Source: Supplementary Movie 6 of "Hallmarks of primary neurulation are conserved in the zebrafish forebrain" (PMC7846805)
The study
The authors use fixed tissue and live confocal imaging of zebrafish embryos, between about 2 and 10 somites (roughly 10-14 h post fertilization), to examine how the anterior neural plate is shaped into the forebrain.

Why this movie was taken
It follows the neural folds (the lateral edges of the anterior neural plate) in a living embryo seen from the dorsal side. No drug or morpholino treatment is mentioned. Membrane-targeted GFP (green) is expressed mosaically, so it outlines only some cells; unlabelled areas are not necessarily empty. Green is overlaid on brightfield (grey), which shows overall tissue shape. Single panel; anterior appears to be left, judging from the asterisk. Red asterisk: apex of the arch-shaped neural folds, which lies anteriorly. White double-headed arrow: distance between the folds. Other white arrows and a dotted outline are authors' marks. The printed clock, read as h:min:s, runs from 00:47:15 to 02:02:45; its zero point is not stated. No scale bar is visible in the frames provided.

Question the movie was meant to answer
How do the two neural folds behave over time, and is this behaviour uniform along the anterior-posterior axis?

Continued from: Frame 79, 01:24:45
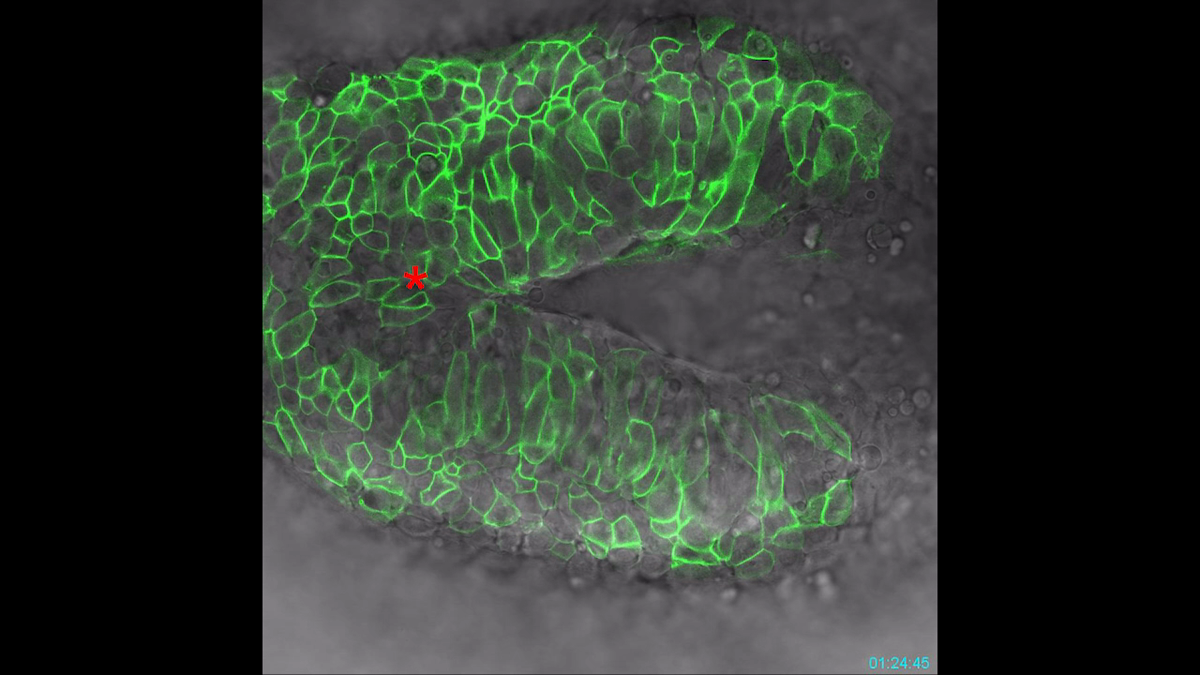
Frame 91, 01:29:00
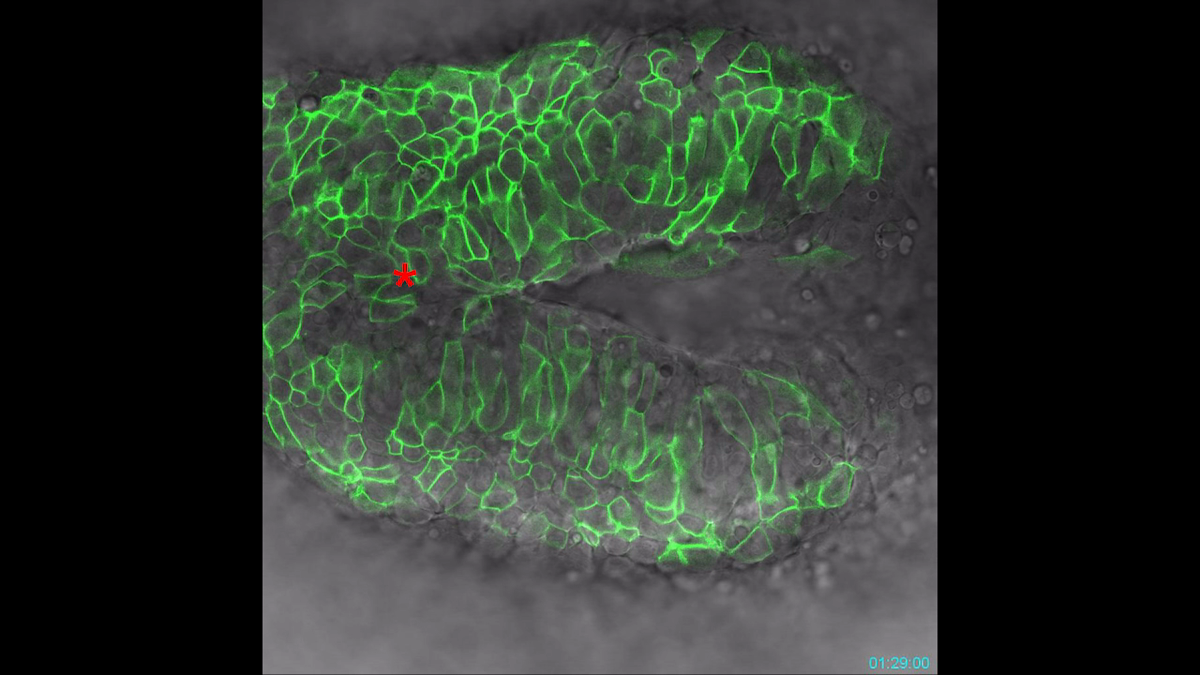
The two sides are now drawing together at a focus just behind the apex, where the arch opens. Edge cells of the more labelled fold stretch into a fan of slender profiles whose medial ends meet at one membrane-rich spot, the site the authors' arrow marks. From about 01:26:45 a short membrane stalk reaches from that spot across the mouth to the opposite edge, then breaks into dots and is gone by the end. A boxy cell across the seam gradually becomes slender and angled, its tip pointing to the same spot. The fan resembles the semi-rosette of surface cells with shortened medial borders at the zippering point of the mouse spinal neural tube (PMC7008250). Constriction and adhesion remain guesses here, but the stalk makes brief protrusions across the seam more likely.

The mouth of the gap stays nearly in place while the apex drifts anteriorly, so the seam again lengthens modestly, further supporting front-to-back closure. Farther back, the folds remain widely separated. The less labelled fold moves medially largely as a unit, and the other's outer cells advance more than its deeper cells near the seam.

The broad surface cell is exposed over a larger area again, so its earlier shrinkage was probably at least partly a focus change rather than permanent covering by the fold.

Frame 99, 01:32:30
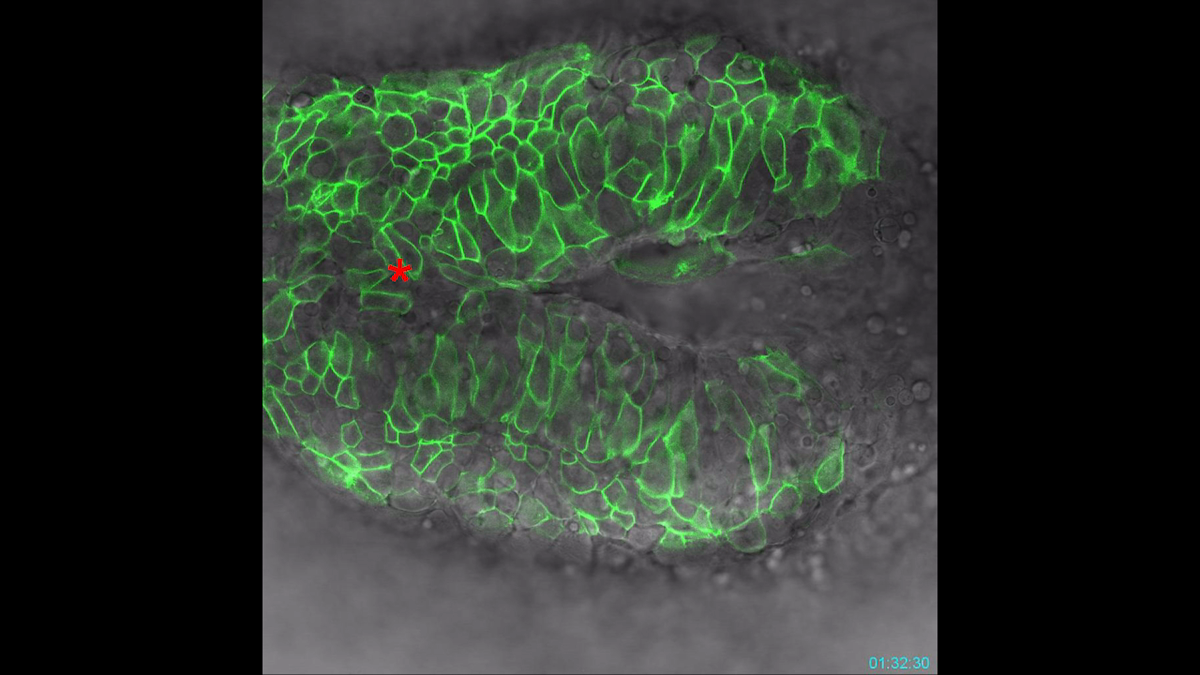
The seam keeps extending backward, and the cells along it rearrange. The fan of edge cells that met at one membrane-rich spot flattens into a slender profile lying lengthwise between the two sides. The mouth of the gap shifts backward while the apex drifts slightly anteriorly, further supporting front-to-back closure. The boxy cell opposite loses its pointed tip and becomes rounded medially, so the shared focus was transient. Stable constriction there now seems less likely than brief contacts being replaced as the seam advances, though a depth change could contribute.

Farther back, the gap narrows by roughly a tenth. In the field the less labelled fold moves most, but the apex and seam shift the same way, and measured against them both folds approach the midline. The more labelled fold's outer cells advance more than its edge, so it is still compacting.

The broad surface cell acquires a persistent membrane-rich spot, perhaps a ruffle or overlapping process. In the more labelled fold, an angular cell becomes round and stays round, consistent with mitotic rounding or a new section; no division is visible. Nearby, a compact membrane ring crumples into a mesh of folds, possibly blebbing or overlapping membranes.

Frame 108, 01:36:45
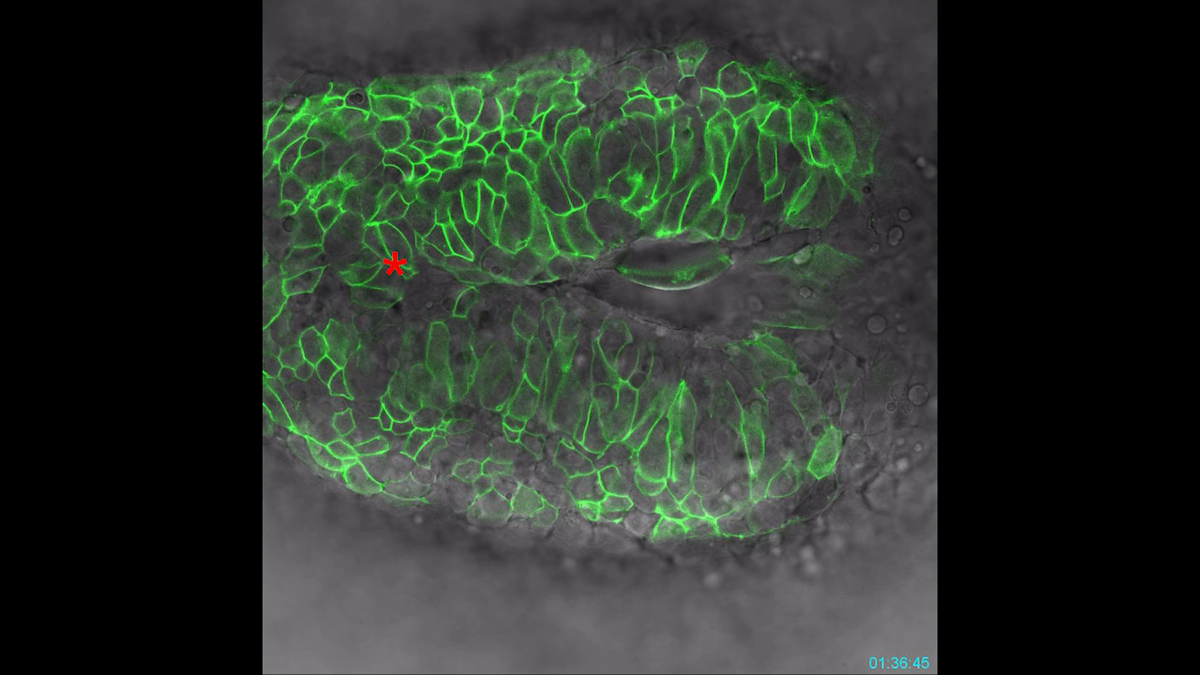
The folds keep closing backward from the apex: the mouth of the gap shifts posteriorly while the apex drifts slightly anteriorly, so the seam lengthens at both ends relative to the field, again supporting front-to-back closure. Behind the mouth, the less labelled fold moves medially as a unit while the opposite edge stays almost fixed in the field; because the seam shifts toward that edge too, both folds are still approaching the midline. Slender edge cells remain stretched lengthwise along the seam.

The broad surface cell gradually gains a sharp, curved free margin, also strongly refractile in brightfield, so it is probably bulging or lifting at that edge. Farther back, a second thin, faintly labelled cell emerges as a broad sheet across the gap. It may be spreading or simply entering the section; either way, a flat covering layer probably overlies the still-open folds. Periderm is a good candidate, since in other zebrafish embryos it bridges the gap between the forebrain folds until they fuse (PMC10659374).

In the more labelled fold, an open polygonal cell collapses into a curled, membrane-rich mass, suggesting ruffling, blebbing or a new depth. The previously rounded cell stays round throughout without dividing, so mitotic arrest or rounding remains possible but unproven.

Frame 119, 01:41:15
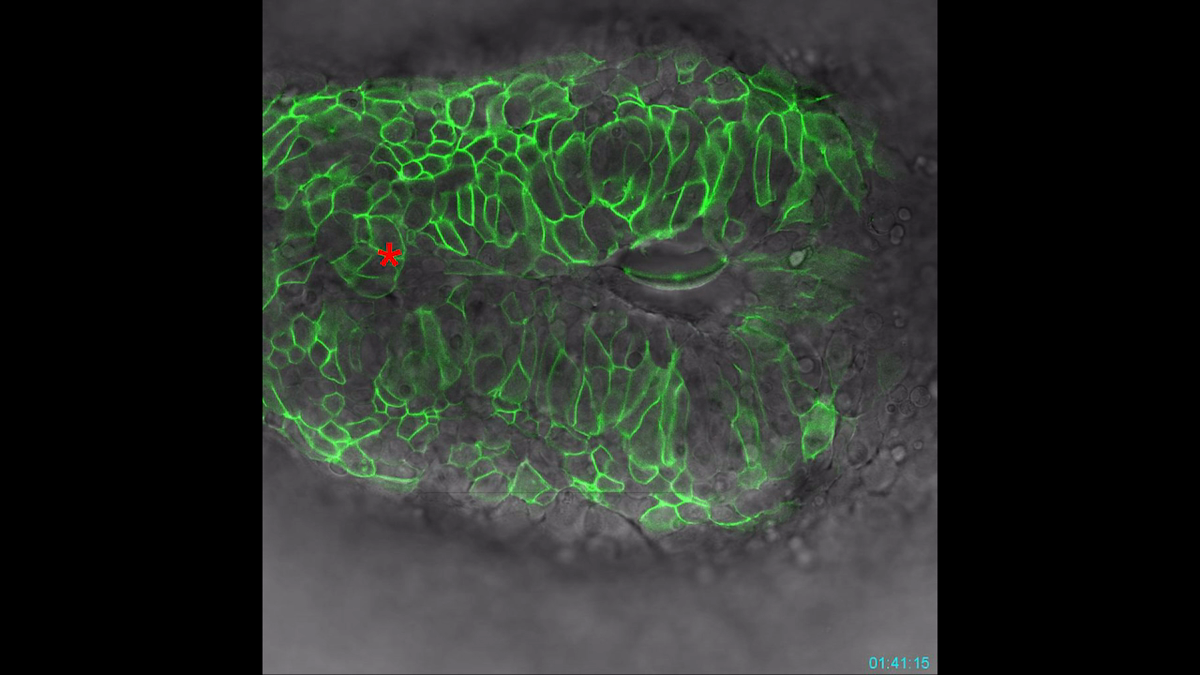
The open groove is now pinching behind as well as sealing in front, so closing backward from the apex is only part of how the folds close. The authors' outline shows an eye-shaped opening, with a front corner, a wide middle and a narrow waist where the folds come close before flaring apart. Over this interval the front corner retreats posteriorly while the less labelled fold's edge advances at the waist, narrowing it more than the middle. A second closure site may be forming there, but no contact is visible yet.

In the less labelled fold, elongated cells beside the middle of the opening extend sharp, narrow tips medially, advancing further than their outer ends, mostly late in the interval. They may be lengthening or narrowing toward the groove, though a new depth could expose these tips.

The thin sheet behind the waist becomes streaked, perhaps wrinkling as the folds crowd it. The broad surface cell keeps its curved refractile margin but spans slightly less of the opening.

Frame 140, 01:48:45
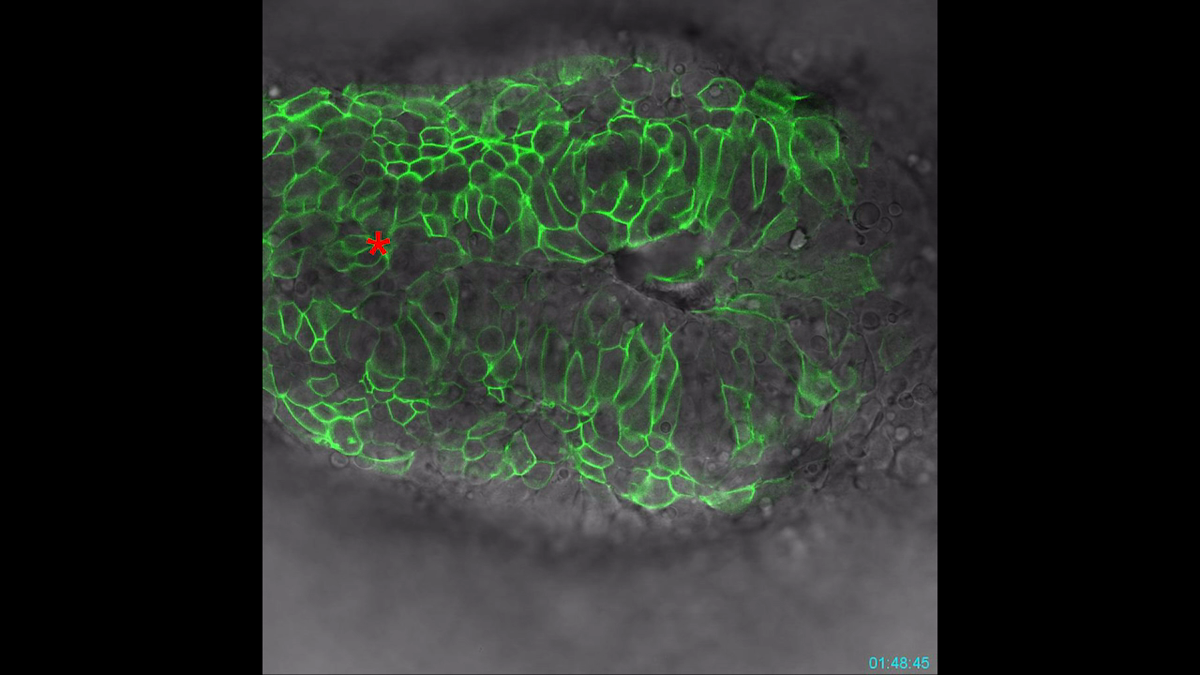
The eye-shaped opening is now shrinking from both ends. The less labelled fold moves medially and narrows the waist, where the authors' arrow marks the rear corner, while the opposite edge bulges slightly toward it. The apex and seam shift toward the more labelled fold at nearly half the less labelled fold's speed, so both folds are closing on the midline. At the front, the corner nearly holds its place as the apex and neighbouring cells drift anteriorly, so the front seam lengthens only a little relative to the tissue. This strengthens the idea of a second closure site, although the overlying sheet hides whether the neural edges touch.

The wedge-shaped cells beside the opening keep their pointed medial tips, but their outer ends advance at least as far. Continued elongation therefore does not explain this step; whole-fold movement fits better. At the waist, streaky membrane resolves into slender profiles along the fold edge leading to the rear corner, probably cells aligning there or entering focus.

The broad surface cell's curved margin withdraws from the front corner, and membrane concentrates at its rear end. It may be retracting or crumpling as the opening shrinks, or leaving the section. The sheet behind it looks smoother, so the wrinkling I suggested was not sustained.

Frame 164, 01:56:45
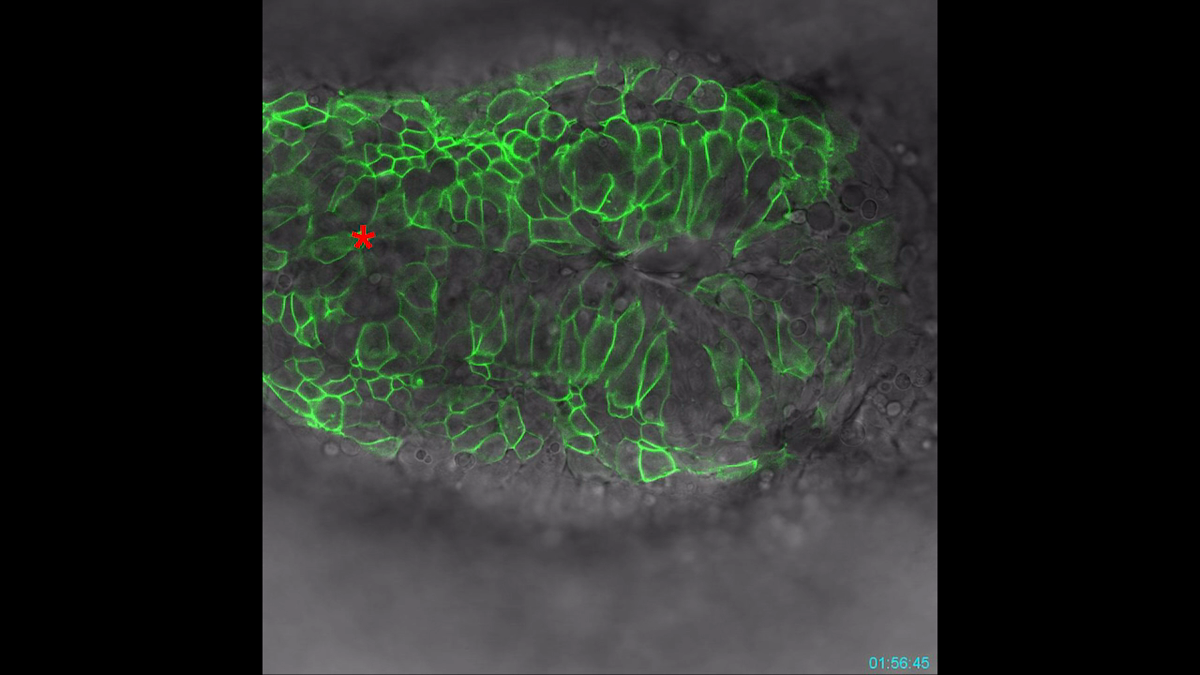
The eye-shaped opening is now closing quickly from both ends. Between the authors' two outlines, about six minutes apart, it loses roughly a third of its length and width. Its front corner moves posteriorly while the apex drifts the other way, and its rear corner moves anteriorly, so this is the clearest evidence yet for two closure points. The less labelled fold moves most in the field, but the seam shifts the same way at almost half that speed, so the other fold also closes on the midline.

In the less labelled fold, labelled cells before and behind the opening now slant toward it like a fan. The wedge-shaped cells' outer ends advance as far as their tips or farther, and some look shorter and broader: tissue is being pushed or drawn in behind them, though tilting out of the section could contribute. Labelled profiles from both folds reach the front corner, where brightfield shows radiating creases. Tension may be puckering the rim, but an actomyosin purse-string is only a guess.

The broad surface cell's curved margin fades away, and the rear sheet dwindles to a posterior patch. Either they retract or the section now lies below them.

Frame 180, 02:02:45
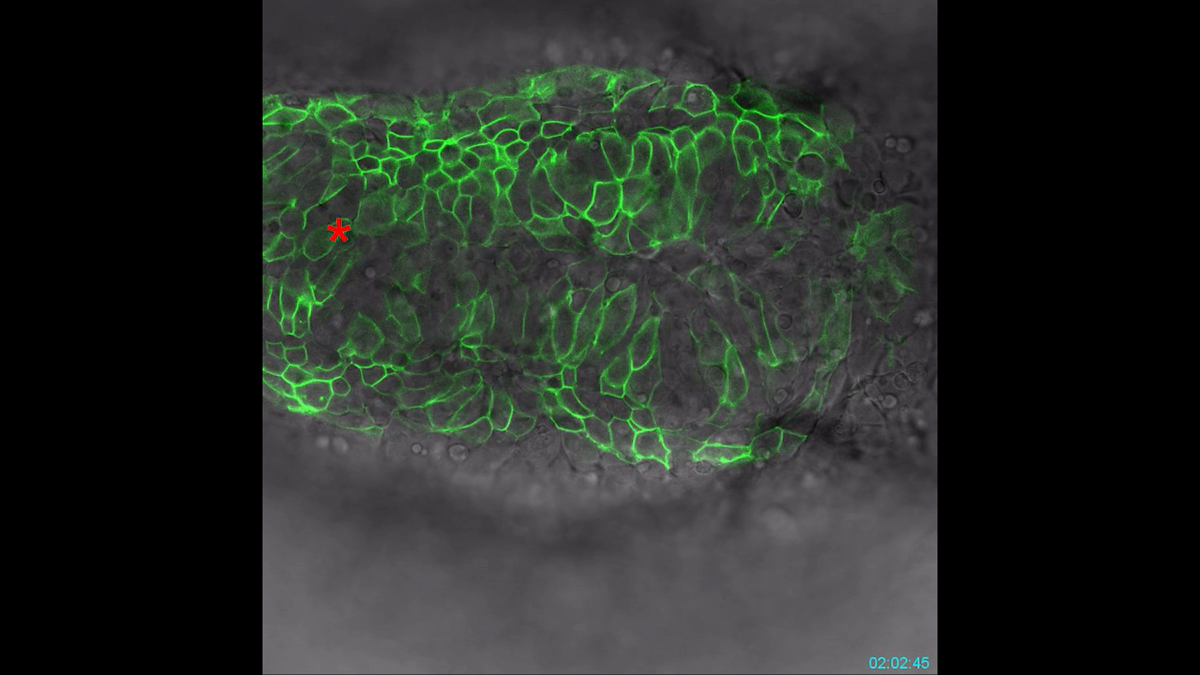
The folds have all but closed the eye-shaped opening. The authors' outline about two minutes before the end encloses only a small lens, its front and rear corners both drawn inward. By the last frame only a faint slit remains, and the dark, creased rim fades. This supports two closure points converging on a middle gap, rather than a single front-to-back zipper. Contact in this section does not prove fusion, and a changing depth may hide a remaining groove.

The less labelled fold moves toward the closing site while the opposite edge hardly moves in the field; the seam again shifts toward that edge, so part of this difference is drift. The wedge cells' outer ends advance more than their medial tips, as though the tissue behind them is still crowding in. The apex shifts anteriorly more than cells beside the closing site, so the tissue is probably lengthening as it narrows, but by only about a fifth as much. Most of the narrowing must therefore be taken up by folding, thickening or movement to another depth rather than by planar convergent extension.

The rear sheet is larger and brighter again, so its earlier dwindling was not lasting retraction. In the more labelled fold, the large round profile resolves into angular outlines; a new depth or division could explain this.

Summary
The anterior neural plate narrows as its folds converge on the midline, carrying whole bands of mediolaterally elongated cells inward. At 00:47:15 the folds form a wide arch, joined only at the apex. Convergence is already under way in the first five minutes and proceeds steadily; the gap the authors mark halves by 01:26:45. Outer margins and deeper cells move in with the borders, so edge traction alone is unlikely to explain closure. The more labelled fold compacts from side to side as it moves, while the less labelled fold comes in largely as a unit.

From about 01:01 thin processes or membrane edges intermittently span the mouth of the gap. Between about 01:20 and 01:37 the seam lengthens backward from the apex while edge cells stretch along it. By 01:41:15 the folds also pinch farther back, enclosing an eye-shaped opening. Both corners then move inward, and only a faint slit remains at 02:02:45. The apex moves anteriorly, so the tissue lengthens, but only by roughly a tenth overall, far less than it narrows; most tissue must go into folding or depth.

The less labelled fold often moves farther in the field, but the apex and seam drift toward the other fold. Measured against them, both folds usually contribute comparably, so the movie gives no good evidence that one side drives closure.

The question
The folds converge until they nearly meet, but not uniformly along the anterior-posterior axis. The movie answers clearly at the level of tissue shape. The arch closes backward from the apex first (01:20:45 to 01:36:45). A second site then pinches behind a still-open middle (outlined from 01:37:45), and the two corners approach each other (01:48:45 to 02:02:45), leaving the middle to close last. Other live imaging of zebrafish forebrain also shows an eye-shaped opening zippering shut between two closure points, after a posterior part of the groove has closed (PMC10659374).

It answers only partly how this happens. Focus shifts, mosaic label and overlying flat cells prevent me from confirming neural contact or fusion at the rear site, and a single embryo cannot show how consistent the pattern is. Membrane GFP does not reveal forces or adhesion.

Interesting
1. Elongated cells fan around the eye-shaped opening, with creases at its rim by 01:56:45. Local tension, perhaps an actomyosin cable, could help close it, but passive crowding is equally possible. Confidence is low. Live myosin and actin reporters, with laser cuts at the rim and in lateral tissue, would test this.

2. Thin processes cross the mouth of the gap around 01:16 to 01:20 and again from 01:26:45, and by 01:29:00 edge cells fan into a membrane-rich focus that is gone by 01:32:30. The fan resembles the semi-rosette at the mouse zippering point (PMC7008250), and mouse closure needs fold-tip protrusions (PMC4846376). Brief contacts may be replaced as the seam advances. I am fairly confident of the processes, but not that they adhere or pull; some could be rims of thin cells. Fast volumetric imaging with two-colour mosaic membranes and a cadherin reporter could show this.

3. Thin cells span the open groove, and one develops a curved, refractile margin around 01:36:45. They are probably periderm, which bridges the forebrain folds in other zebrafish embryos (PMC10659374), but non-neural ectoderm is not excluded and their role is unknown. Layer-specific reporters with optical cross-sections would identify them, and ablation would test whether closure needs them.

